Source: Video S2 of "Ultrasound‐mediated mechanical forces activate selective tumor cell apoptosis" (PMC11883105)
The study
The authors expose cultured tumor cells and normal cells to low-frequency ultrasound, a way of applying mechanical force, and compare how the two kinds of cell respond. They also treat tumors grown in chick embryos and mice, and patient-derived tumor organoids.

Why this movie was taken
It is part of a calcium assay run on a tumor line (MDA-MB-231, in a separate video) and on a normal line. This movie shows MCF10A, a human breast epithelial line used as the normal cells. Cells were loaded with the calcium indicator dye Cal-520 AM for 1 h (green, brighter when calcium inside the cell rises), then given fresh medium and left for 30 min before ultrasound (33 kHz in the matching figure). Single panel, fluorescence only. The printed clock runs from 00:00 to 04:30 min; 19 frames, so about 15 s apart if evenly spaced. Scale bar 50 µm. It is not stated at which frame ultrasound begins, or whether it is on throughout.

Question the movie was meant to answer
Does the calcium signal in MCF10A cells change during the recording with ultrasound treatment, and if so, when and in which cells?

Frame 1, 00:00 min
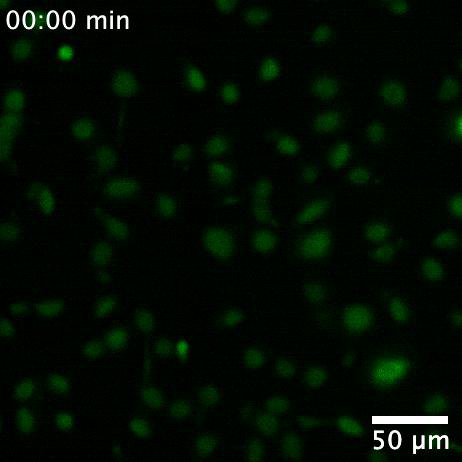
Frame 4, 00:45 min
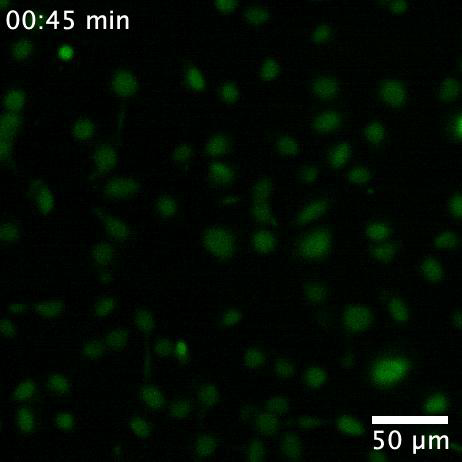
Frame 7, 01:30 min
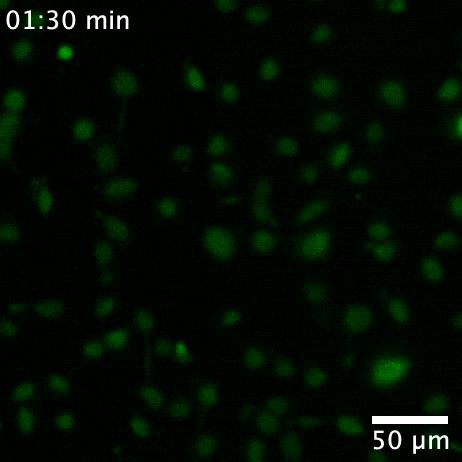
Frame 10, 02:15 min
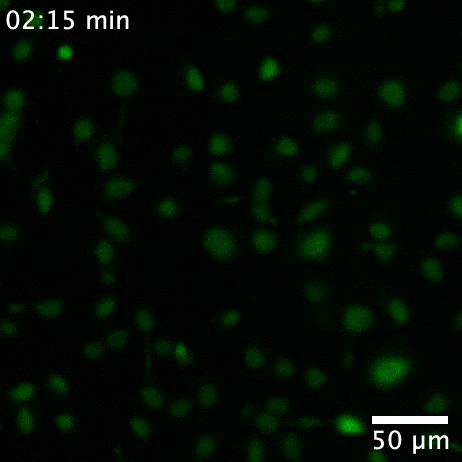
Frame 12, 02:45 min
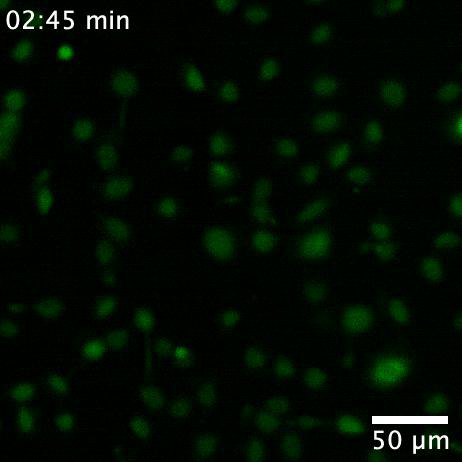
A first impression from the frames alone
Pair with a shared 90 s rhythm whose follower nearly drops out in the third round. The leading cell flares at 01:15, 02:45 and 04:15. Its partner is raised at 00:00, peaks at 01:30 and 03:00, and brightens only slightly by 04:30. Two rounds keep the same one-frame lag, and the partner's raised state at 00:00 fits the same 90 s grid. A strong third leader flare with little follower response looks like either weak, unreliable coupling (gap-junction IP3 or released ATP) or two similar oscillators, one of which skips or runs late. A skipped beat is informative: a coupled follower should depend on the leader, whereas an independent oscillator should drift in phase. Peak times are seen; coupling is inferred, and the movie ends before a late follower peak could appear.

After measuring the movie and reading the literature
Two touching breast cells pulse in loose step
In one touching pair of normal breast cells, calcium pulses came about 90 seconds apart and the second cell peaked one frame after the first in two of two complete rounds; the film ends as its third rise begins, so no missed beat is shown and whether the cells influence each other is untested.

What cannot be tested comes first. The recording has 15 s frames, no blocker, no untreated control and no second MCF10A movie, so whether these two cells influence each other, and whether ultrasound matters, is open. No skipped beat is shown either.

The pulses themselves are real. In one touching pair, the left cell brightens at 01:15, 02:45 and 04:15 (dF/F 0.86, 1.64, 1.48). Its partner starts the film raised (0.80) and peaks one frame later in two of two complete rounds, at 01:30 and 03:00 (1.06, 0.97). On the last frame it stands at 0.27 and is still climbing. Noise is about 0.05; bleed, flicker and repeated frames do not explain this.

A small third pulse on time (0.28 of round two) and a full-size one 15-21 s late both fit the last three frames. The partner's level at the leader's peak falls 0.38, 0.15, 0.06, a hint that it is slipping later, no more.

Is the lag more than chance? For this pair alone, not demonstrably. Sliding one trace past the other does as well in 10.5% of shifts at the same lag and 47% at a free lag. Among 13 repeat-pulsing cells, a lag repeats in 1 of 3 neighbouring pairs and 8 of 75 distant ones (p = 0.31). The leader even 'leads' a cell about 185 µm away.

One result points the other way. Across 9 active neighbouring pairs, traces agree at the same frame more than shifted traces do (median correlation 0.43, p = 0.002), and this survives removing our pair. Around the follower, 4 of 6 cells pulse at frames 12-13, against 5 of 73 elsewhere, in a window chosen after the fact. A looser test had missed this (p = 0.21). The pairs share cells, two traces are dim, and a same-frame effect is not the one-frame lag. The process-bearing neighbour joins only one round, so there is no steady wave.

I therefore put loose local coordination at about 50% and independent oscillators at about 43%. Gap junctions or ATP are plausible, from published MCF10A signalling, but untested here. In the tumour movie, 0 of 2 neighbouring repeat-pulsing pairs kept a lag.

The paper reports a flat MCF10A field average; Figures S6, S10 and 7 add nothing on this. The nearest published case is spontaneous, neighbour-coordinated oscillation in NRK epithelial cells. What is left is one lagging pair in one field: a small instance of known behaviour, hidden by a flat average.

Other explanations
1. Independent oscillators of similar period, F a little slower: about 43%. For: the chance-level pair tests above; 13 of 79 cells repeat, at intervals of 60-210 s; F at L's peak frame falls 0.38, 0.15, 0.06 over three rounds. Simulated independent pairs keep such a lag over two rounds in 8% (periods 65-125 s) to 39% (85-95 s). Against: neighbour correlation and the frame 12-13 cluster.
2. Gap-junction IP3 or released ATP specifically, L driving F: a subset of the best explanation, not tested. Against a steady local wave: process-bearing cell P pulses once (frame 13, 1.03) and is silent in the other rounds; the faint cell at (307,105) rises at frames 13 and 18, not at 6-7.
3. Skipped or weakened beat versus late beat, undecidable: round-2 F scaled by 0.28, on time, fits frames 17-19 within 0.02; a full-size pulse 15-21 s late also fits (predicted last frame 0.11-0.38, observed 0.27). Fit errors 0.025 (small) and 0.035 (late, fewer parameters).
4. Common ultrasound drive of the field: about 4%. No field-wide synchrony.
5. Artefact: about 3%. Bleed, flicker and repeated frames are not seen; shared focus shifts in small patches are not fully excluded. Peak heights are uncertain at 15 s sampling.

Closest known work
Nearest, opened: PMC10750190. Unstimulated NRK epithelial cells make spontaneous bursts of 1-6 oscillations of about 1 min each, contiguous groups almost in unison, spreading as waves. Same: repeated epithelial pulses with neighbour coordination. Differs: cell type; large groups rather than one lagging pair.
PMC5982755 (opened): scratch-induced calcium passes to neighbouring MCF10A cells, much less in MDA-MB-231; not rhythmic. It cites Furuya 1993 on spontaneous calcium oscillations in mammary epithelial cells (title only, not read).
PMC12071985 (opened): ATP raises calcium in MCF10A; P2Y2 present. No pair rhythm in the passages read.
PMC5226819 (opened): model of gap junctions pulling unequal neighbours into phase waves. Theory only.
PMC9652252 (opened): MCF-10A voltage comparatively static; no calcium pair data.
PMC5317010 (abstract only): spikes in local groups of fly disc cells.
Left as new: only one lagging pair, in this line, in one field; the kind of behaviour is known.

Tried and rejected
My first reading favoured independent oscillators and said neighbours were not better matched; that rested on a test allowing ±2 frames of lag (p = 0.21). The tighter test went against it, and I lowered that reading from 60% to 43%. The same ±2 test on S1 gave p = 0.0175, though its closest pairs may be split cells.
Not resolved: late versus small third pulse; phase drift (about 3 s lag change, against errors of 2-3 s or more). Repeating wave through neighbouring cells: not supported. Repeat-lag excess among neighbours: 1 of 3 vs 8 of 75, p = 0.31. A first fitting script returned nothing and was rerun as a check.

